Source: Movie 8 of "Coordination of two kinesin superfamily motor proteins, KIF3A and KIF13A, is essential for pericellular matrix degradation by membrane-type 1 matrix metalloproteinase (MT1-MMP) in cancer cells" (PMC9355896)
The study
The authors use siRNA knockdown, matrix degradation and invasion assays, and live imaging in human HT1080 fibrosarcoma cells to ask which kinesins are involved in moving vesicles containing MT1-MMP, a membrane-bound enzyme that degrades extracellular matrix.

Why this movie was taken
It is the control of the knockdown set. Cells received non-targeting siRNA, then a plasmid for MT1-RFP (MT1-MMP tagged with red fluorescent protein; red, the only channel). They were seeded on a gelatin-coated coverslip chamber and filmed live on a Zeiss LSM980 in confocal mode. Single panel; one frame every 2 s, 121 frames, printed clock 00:00 to 04:00 (min:s). Scale bar 20 µm.

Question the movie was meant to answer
Where is MT1-RFP in a control cell, and do MT1-RFP-containing structures move over four minutes; if so, how and where?

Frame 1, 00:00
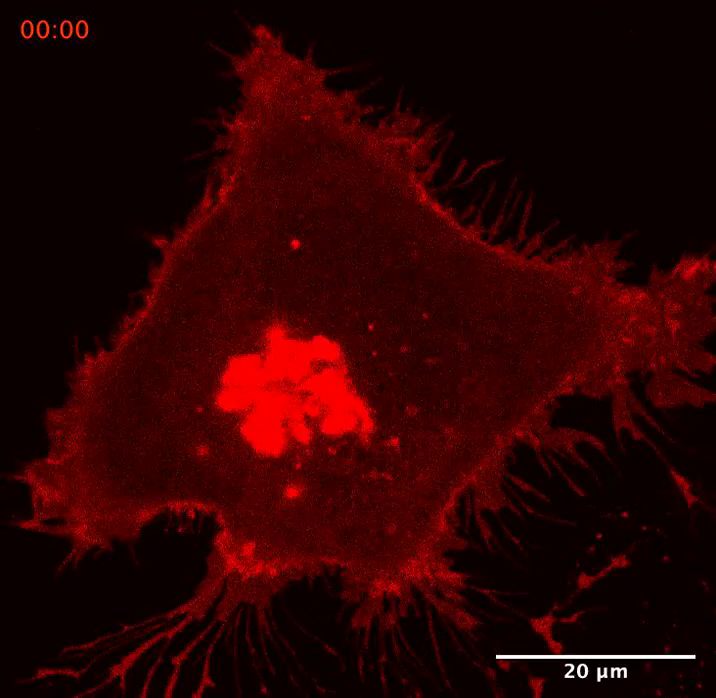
This HT1080 fibrosarcoma cell carries MT1-MMP, a transmembrane protease that digests matrix at the cell surface, tagged here with RFP. From other work, new MT1-MMP passes through the ER and Golgi to the plasma membrane, is endocytosed, and can be recycled or degraded. Kinesins generally carry such vesicles outward along microtubules and dynein carries them inward. Non-targeting siRNA should leave the kinesins intact, so this cell sets the baseline for traffic.

At the start, MT1-RFP is held in two main pools. The larger is a lobed, saturated cluster about 15 µm across, probably Golgi with neighbouring endosomes, swollen by overexpression; without an organelle marker I can't separate them. The second is the plasma membrane, where MT1-RFP outlines the margin and its fine protrusions, so some protein has evidently reached the surface. Between them lie sparse puncta, mostly a micrometre or less, several close to the cluster: candidate vesicles or endosomes, whose direction one frame cannot reveal. Long, branching fibres along the lower margin look like retraction fibres, and the detached, labelled fragments beyond them may be membrane left behind as the cell edge withdrew, or part of a neighbour.

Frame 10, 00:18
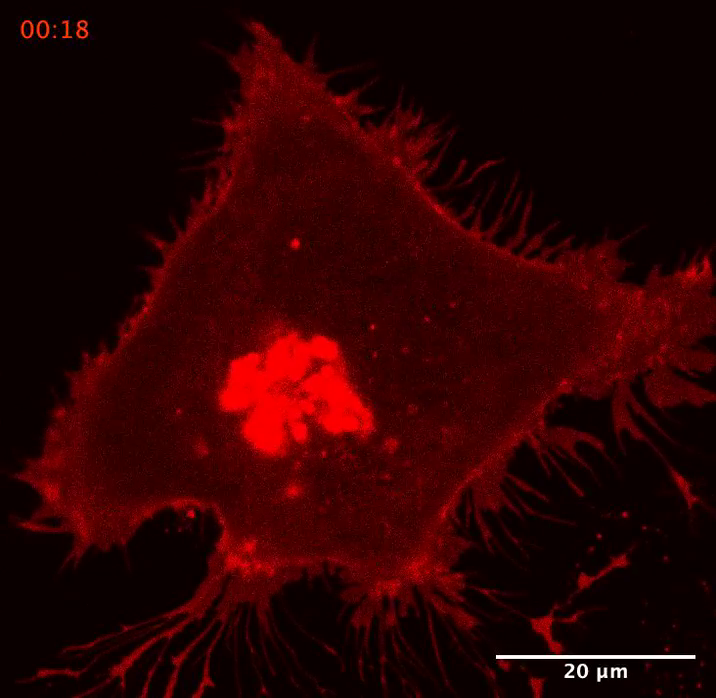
In this control cell, MT1-RFP traffic is selective: most labelled structures stay put while at least one small carrier travels. A punctum just outside the perinuclear cluster, on the side facing the left margin, moves about 2 µm further out in 18 s. It does so in two steps: just over 1 µm in the first 4 s, roughly 0.3 µm/s, a pause of about 4 s, then another 0.6 µm between 00:08 and 00:10, after which it hardly advances. Such stop-and-go stepping fits motor-driven transport along a microtubule, probably kinesin-powered given its outward direction, though microtubule polarity is not visible and one short path cannot exclude dynein or passive drift.

Its neighbours barely move: the bright punctum nearer the top of the cell and the small dots on the cluster's other flank shift by fractions of a micrometre, so they are probably tethered or paused. The cluster keeps its core, but its top lobe fades gradually. That could be remodelling, yet the margin also looks sharper, so a slight focus change may explain it. No carrier is seen reaching the plasma membrane.

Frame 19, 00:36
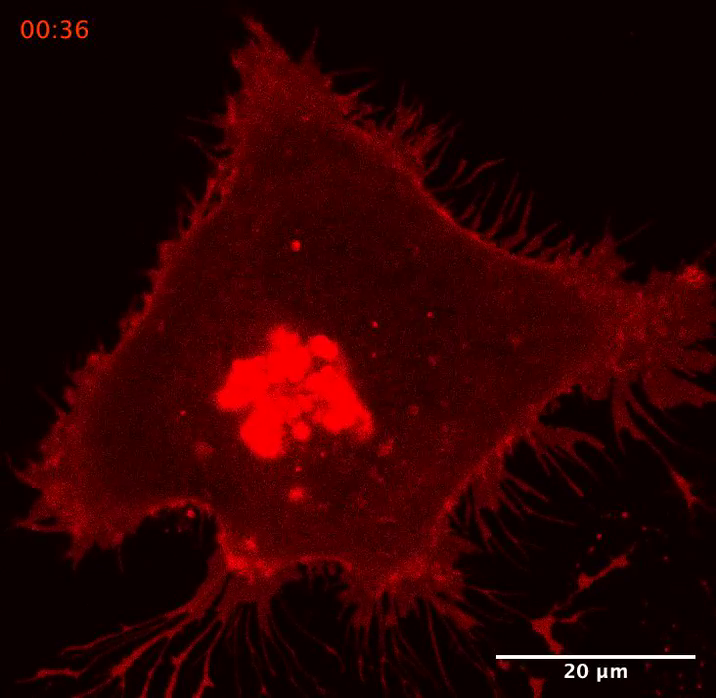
The carrier that travelled outward earlier has now stopped. The small MT1-RFP punctum between the cluster and the left margin stays within about 0.4 µm of its place for most of these 18 s. A run followed by a pause is common for microtubule cargo, when motors detach, oppose one another or a tether takes hold; which applies here can't be told. The punctum nearer the top of the cell and most of those on the cluster's other flank also only jitter. One there may be an exception: it vanishes between 00:32 and 00:34 while a dim patch about 2.5 µm farther from the cluster sharpens into a punctum. A fast outward hop would explain both, but two frames cannot link them, so long-range transport remains sparse in this plane.

The cluster's top lobe brightens again from about 00:28. Its earlier fading was therefore probably movement through the optical section rather than loss of MT1-RFP, and no carrier is seen budding from it. The surface is livelier: at the tip of the right-hand extension, an elongated labelled protrusion becomes ring-like, then a compact patch, probably a ruffle folding back. The retraction fibres hardly move, as expected if they are anchored to the gelatin.

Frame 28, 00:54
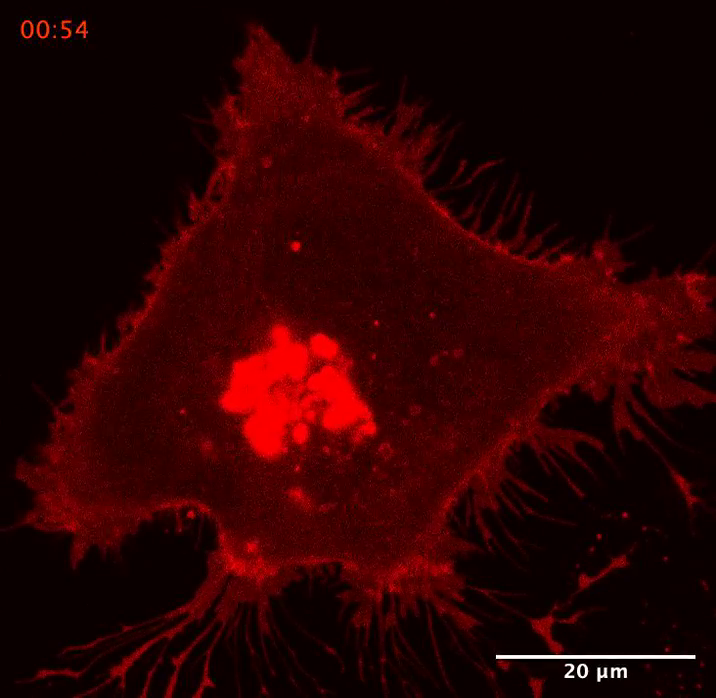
MT1-RFP traffic remains sparse in this control cell, and the clearest change is in compartment shape. Below the cluster, a compact labelled body stretches over the 18 s into a dimmer streak pointing away from the cluster, roughly 1–2 µm long. It could be an endosome drawing out a tubule; in other work, MT1-MMP endosomes form tubules as motors pull on them during delivery to the surface. I see no carrier detach, though, and a second body drifting into the plane could look similar.

Just beyond the cluster's lower right flank, a vesicle over 1 µm wide now shows a labelled rim around a darker interior, as expected for a transmembrane protein in an endosome's limiting membrane. The cluster also resolves into more separate rounded bodies as its top lobe narrows. Because the cell margin sharpens too, a small focus shift probably contributes.

The carrier that ran earlier is still paused, and the other bright puncta only jitter.

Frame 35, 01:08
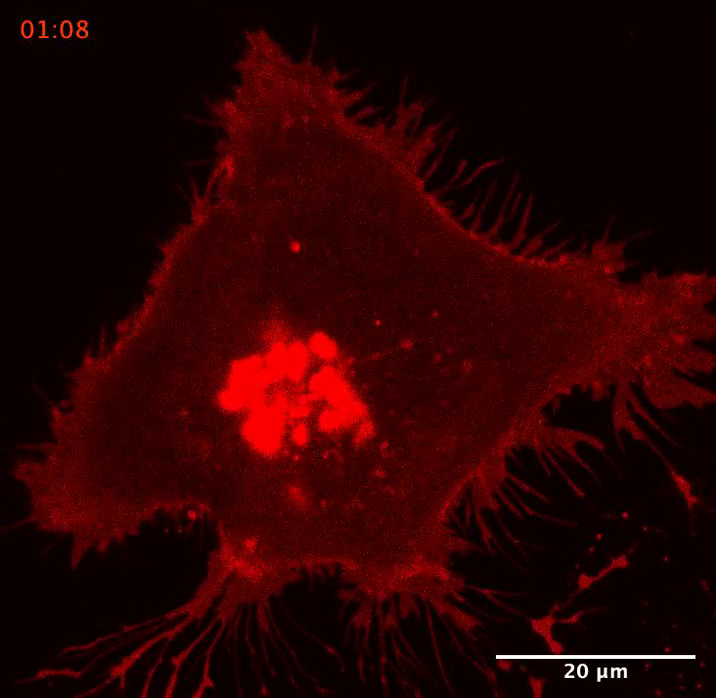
The control cell now sends a labelled body out of its MT1-RFP cluster and along a straight path, its clearest directed traffic so far. At 01:00 the cluster's upper right flank bulges; by 01:04 a rounded body about 1 µm wide stands clear of it, heading for the right-hand extension. By 01:06 the body is almost 3 µm farther on, about 1.5 µm/s, and by 01:08 it has slowed, some 5–6 µm from where it began. A fine labelled line trails from it back toward the flank, so the body probably draws out a membrane tubule as it goes. Because it is followed from the flank outward frame by frame, a tubule merely drifting into the optical section is unlikely. The speed and straight path suit a motor, probably a kinesin, pulling along a microtubule, though neither is labelled. The line passes a punctum that has sat beside this flank all along, and its root in the cluster is not resolved.

The cluster's top lobe fades to haze, probably leaving the plane again. Below the cluster, the earlier streak loses its tail while its compact body stays, so that case for tubulation is weaker. The ring-like vesicle no longer reads as a clear ring, and the carrier that ran earlier remains paused.

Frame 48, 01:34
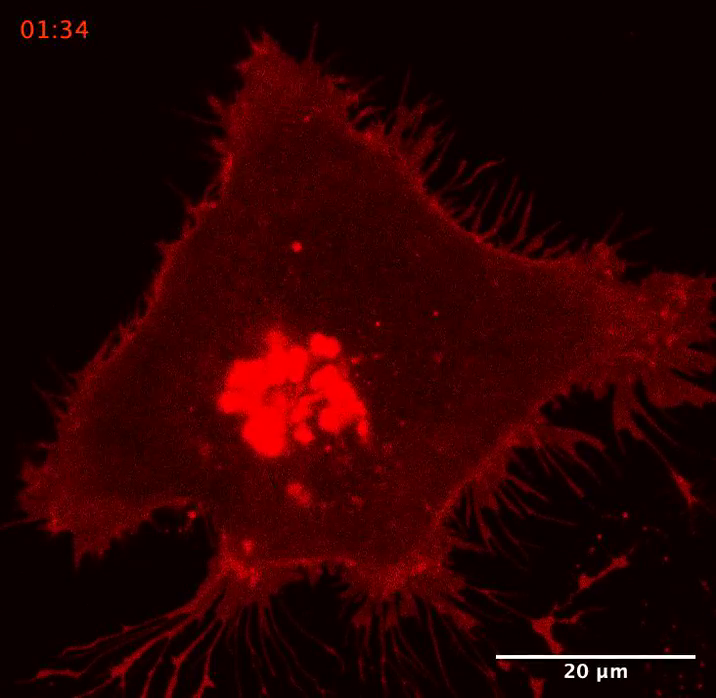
The outgoing MT1-RFP tubule appears to break, and no delivery to the surface is shown. At 01:12 a line still joins the cluster's flank to the body at its outer end. By 01:14–01:16 that body has been drawn into a separate streak about 4 µm long, its outer end roughly 10 µm from the flank, and by 01:16 a gap of about 3 µm divides it from a stub beside the cluster. The streak shortens from about 01:18, stops advancing and fades by about 01:28, leaving small puncta on that flank at 01:34. Scission, releasing a tubular carrier, would explain the gap, as motors stretching a tubule could help it break; but the middle stretch may have thinned below detection or left the optical section, and the streak's fading could likewise be departure from the plane.

The carrier that ran outward earlier ends its long pause, shifting nearly 1 µm back toward the cluster, mostly between 01:20 and 01:26, while the bright punctum nearer the top of the cell barely moves. Such reversals fit cargo carrying both kinesin and dynein, though one short step can't identify the motor.

The body below the cluster brightens and enlarges, and labelled patches sharpen in the right-hand extension, probably membrane folds; focus may contribute to both.

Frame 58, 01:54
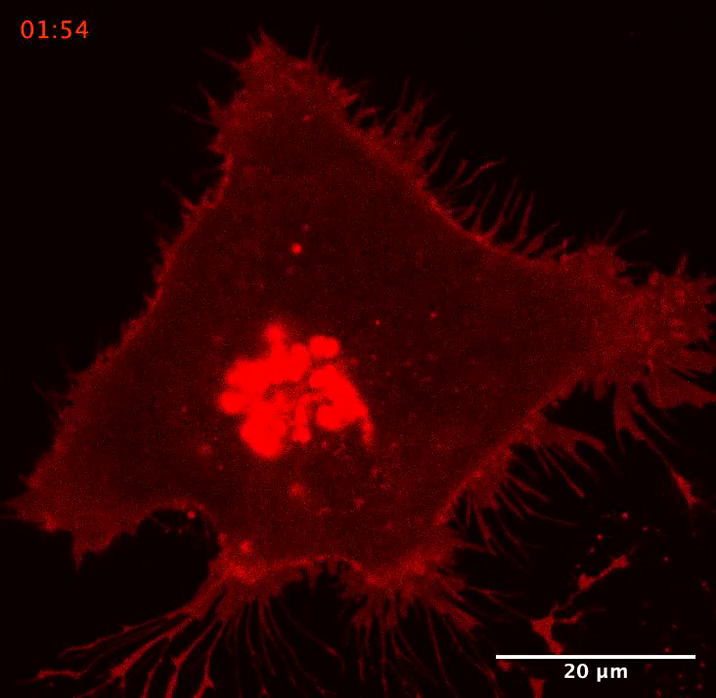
One MT1-RFP carrier in the control cell now runs inward in two bursts. A small punctum between the cluster and the right-hand extension, which had kept its place for nearly a minute, moves almost 2 µm toward the cluster between 01:34 and 01:42, fastest at about 0.35 µm/s. It waits about 10 s, then covers another 1.5 µm by 01:54. Dynein-driven transport along a microtubule is probable, though no motor is labelled. The two brighter puncta nearby and the one near the top of the cell only jitter, so the cell as a whole has not shifted. The carrier on the cluster's left side drifts back outward by about 1 µm, so it keeps reversing.

The body below the cluster stays two-lobed until about 01:44, then shrinks to a dimmer, rounder spot by 01:54. It could be losing membrane to carriers, but none is seen leaving, so partial departure from the optical section is more likely. The top lobe fades to haze and returns as a distinct knob, again behaving like a compartment moving through the plane. The separate bodies inside the cluster now look joined into a short column; fusion or simple contact would look alike here.

In the right-hand extension, the patches give way to smoother membrane edged with fine spikes, so the folds have probably flattened, though focus may contribute.

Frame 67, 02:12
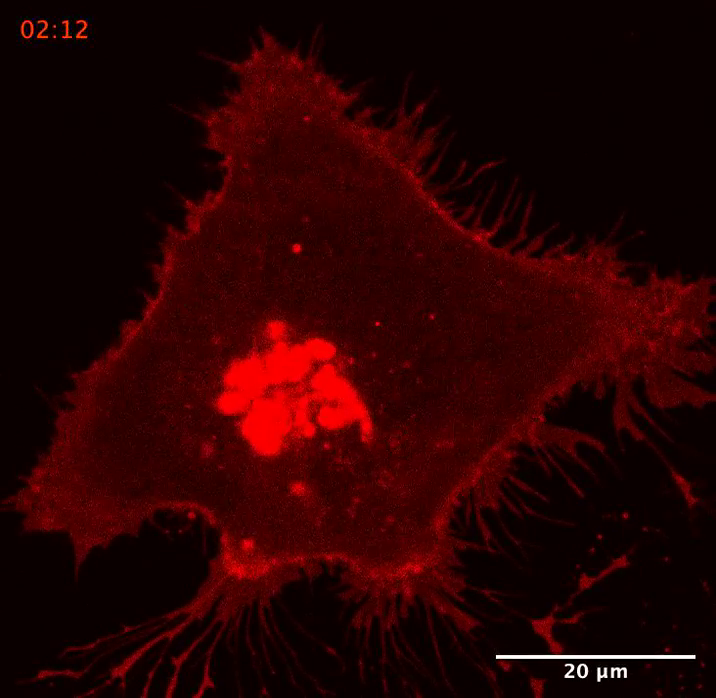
MT1-RFP stays largely where it was in this control cell, and no carrier makes a long run, but the carrier on the cluster's left side keeps reversing. It steps about 1 µm outward between 01:56 and 01:58, holds for 10 s, then steps about 1 µm back toward the cluster by 02:12. Repeated short moves both ways along one line fit cargo bearing opposing motors better than a fixed tether. Toward the right-hand extension, the two sharp puncta hold position to within a fraction of a micrometre, fitting tethered or paused vesicles, and the punctum that ran inward is nearly still again.

The cluster's top knob softens by 02:00, is haze from 02:04 to 02:08, and returns at 02:12 as a smaller round body with a dim gap beneath it. It could be an endosome detaching, but its repeated cycles favour a mobile compartment bobbing through the optical section, with any connection out of plane. The body below the cluster brightens modestly and persists, so its earlier dimming was not lasting loss of cargo.

At the surface, a small rounded bulge appears on the left margin by 02:04 and remains at 02:12, probably a small ruffle or bleb. No vesicle is seen arriving there, so it need not reflect MT1-MMP delivery.

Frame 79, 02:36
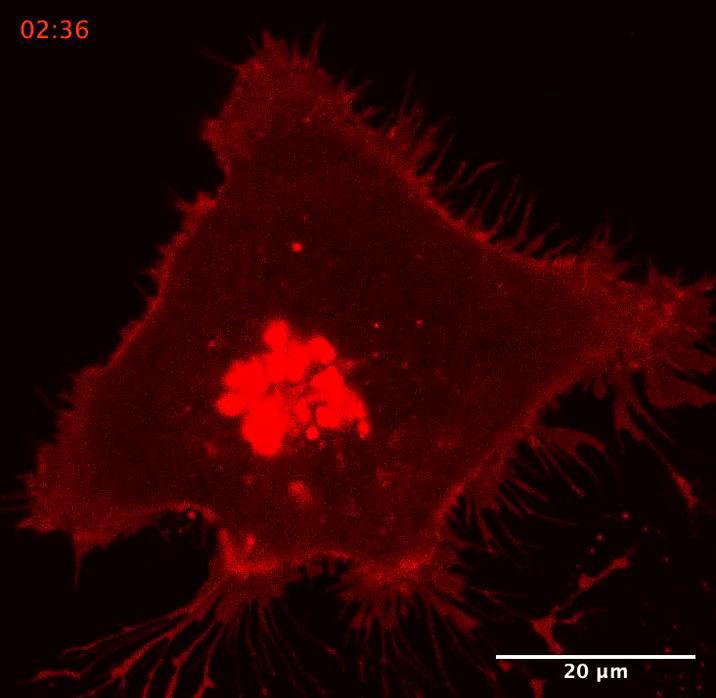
One MT1-RFP carrier in this control cell makes a short, directed step inward. The farther of the two puncta toward the right-hand extension holds still until about 02:24, shifts slightly by 02:28, then covers about 1 µm toward the cluster by 02:32 and stops, a speed near 0.25 µm/s. Its neighbour barely moves, so whole-cell drift is not the cause. Dynein pulling along a microtubule is probable, but one step does not identify the motor. The earlier picture of tethered or paused cargo now favours pausing for this punctum.

A faint spur of about 2 µm appears by 02:28 on the cluster's upper right flank, where the long tubule arose earlier, and remains at 02:36. This flank may be a recurrent site of tubulation, though no carrier is seen leaving.

The cluster's lower right tail rounds into a bead, and a small body beside it becomes distinct, perhaps by tubule retraction or fission; neither travels away. The top knob broadens again, fitting movement through the plane.

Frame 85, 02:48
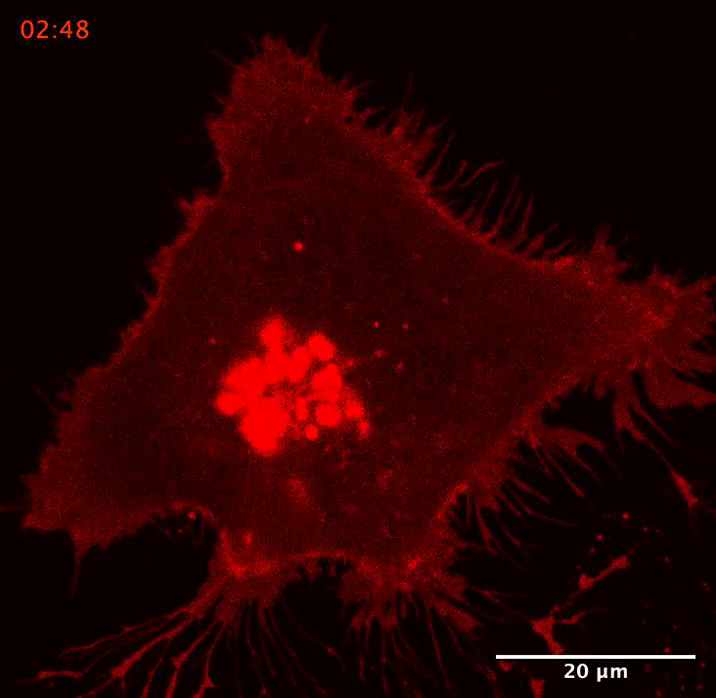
The MT1-RFP carrier toward the right-hand extension takes a second inward step, so its movement is stop-and-go rather than a single slip. It stays almost still until 02:40, shifts slightly over the next few seconds, then covers nearly 1 µm toward the cluster between 02:46 and 02:48, roughly 0.4 µm/s. Its neighbour stays put. Repeating the same direction after a pause strengthens the case for transport along a microtubule, probably by dynein.

The spur on the cluster's upper right flank becomes a faint beaded line about 3 µm long around 02:40–02:44, then reads mainly as separate dots by 02:48. This supports a recurrent tubulation site; the tubule may be breaking into carriers, but no dot clearly travels away.

The cluster's right side resolves into distinct rounded bodies while the body below fades to a dim streak. Compartments shifting through the optical section could explain both, so neither shows fission or cargo loss.

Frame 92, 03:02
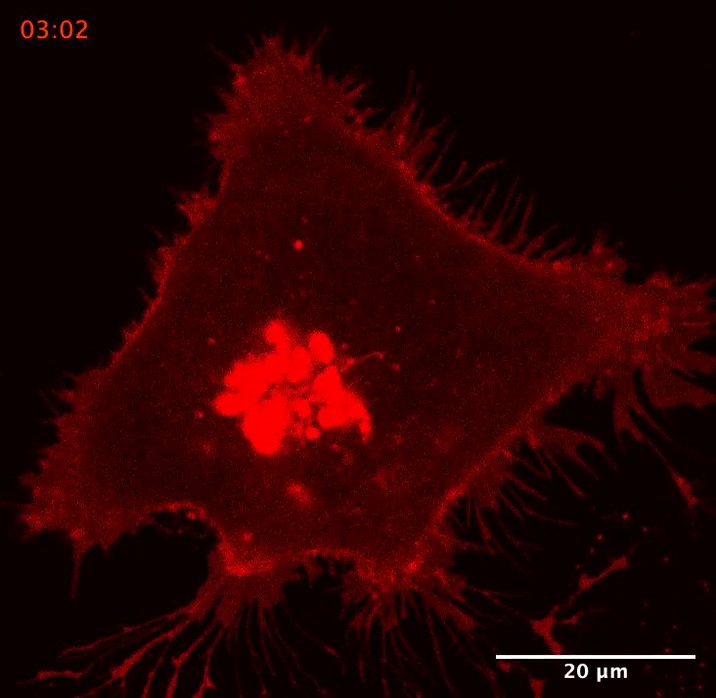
A second MT1-RFP carrier appears to run inward, all the way to the cluster. The inner of the two puncta, still for almost the whole movie, shifts 0.5 µm by 02:54. By 02:56 its place is empty and a punctum of the same brightness sits 2.7 µm nearer, then rests at the cluster's edge until 03:02. If they are one, it moved at about 1.4 µm/s, a speed that suits dynein. The outer punctum meanwhile drifts roughly 0.7 µm inward and pauses.

MT1-RFP also fills a thin tubule on the cluster's upper right flank. The row of dots gives way to an almost continuous line by 02:56, about 4 µm long, persisting to 03:02. Its tip reaches the punctum that has sat beside this flank from the start and hardly advances, so the tubule may be held under tension there. My suggestion that it was breaking into carriers now looks weaker: the dots were probably beads or in-plane parts of the same tubule.

On the cluster's left side, two faint puncta about 1 µm apart give way by 02:56 to one brighter punctum that stays put. They probably met; fusion and mere overlap would look alike. The body below brightens again, so its dimming was not lasting cargo loss. No delivery to the margin is seen.

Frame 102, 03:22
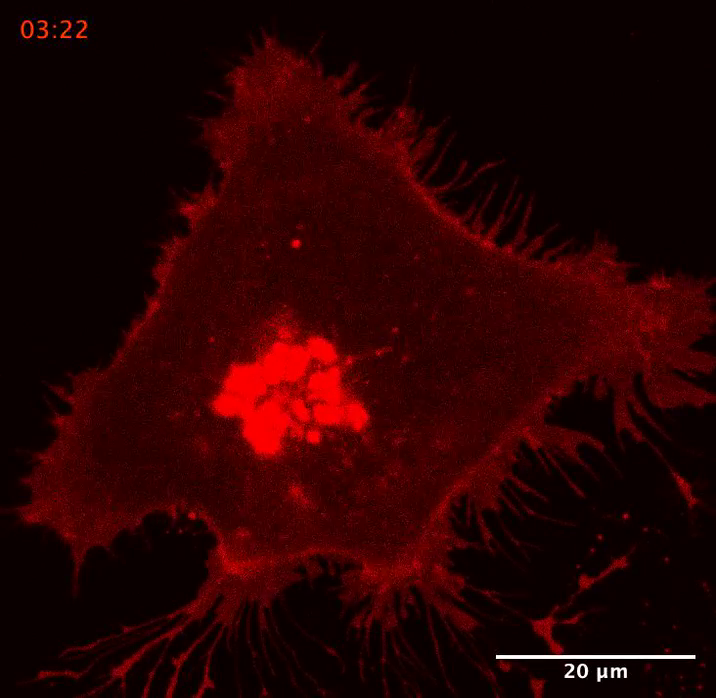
One MT1-RFP carrier now makes the movie's clearest long outward run by a lone punctum. Between the cluster and the right-hand extension, a faint punctum that stayed put until 03:16 covers just over 3 µm toward that extension by 03:22. It can be followed in every frame, at up to about 0.7 µm/s, which suits kinesin pulling along a microtubule. The outer punctum that stepped inward earlier is paused.

On the cluster's left side, the single punctum divides between 03:08 and 03:14: a dimmer one stays, and another moves nearly 3 µm outward before stopping. Two carriers that had met may be parting, or one compartment may have split; either way cargo travels toward the margin, though it does not reach it.

The tubule on the upper right flank fades to a stub and an isolated punctum around 03:14–03:16, then rejoins as a line by 03:20–03:22, its tip only about 1 µm farther out than at 03:02. Breakage and regrowth would fit, but so would parts leaving the plane.

The cluster's lower right tail shortens into a rounded bead between 03:12 and 03:18, repeating its earlier rounding. Recoil of a stretched membrane is probable, though a shift in plane is possible. The top lobe fades to haze again.

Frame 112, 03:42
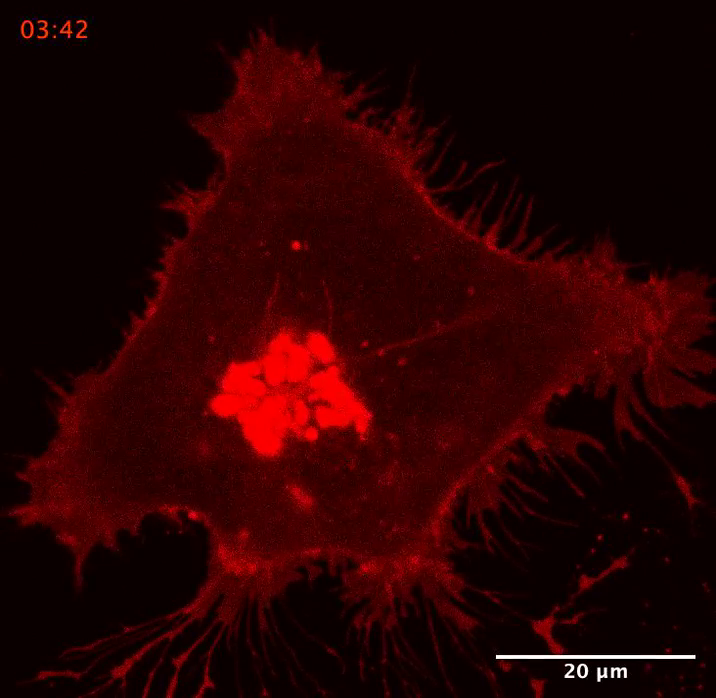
MT1-RFP is now being drawn outward in this control cell in its largest directed transport so far. The tubule on the cluster's upper right flank resumes growth, its tip advancing about 10 µm toward the right-hand extension in 20 s. Most of this comes between 03:24 and 03:32, at close to 1 µm/s; afterwards the tip averages about 0.3 µm/s. Such progressive, straight elongation argues against a tubule merely drifting into the plane and suits kinesin pulling membrane along a microtubule, though the motor is not identified. The earlier slow creep now looks like a pause between runs.

Close beside it, traffic runs the other way: the outer punctum steps about 1 µm inward by 03:28 and 2 µm more by 03:42, nearing the cluster. The same region therefore carries movement in both directions, probably by kinesin and dynein. The punctum that had run outward rests in its new place.

Two more tubules rise from the cluster toward the top of the cell, one visible as a short spur by 03:24. The other emerges as the top knob tapers and vanishes, so that membrane may feed it. Each is about 5 µm long by 03:42, so outward pulling occurs at several sites.

The long tubule's base is faint by 03:42, perhaps thinned, and its tip stops short of the margin, so delivery is not shown.

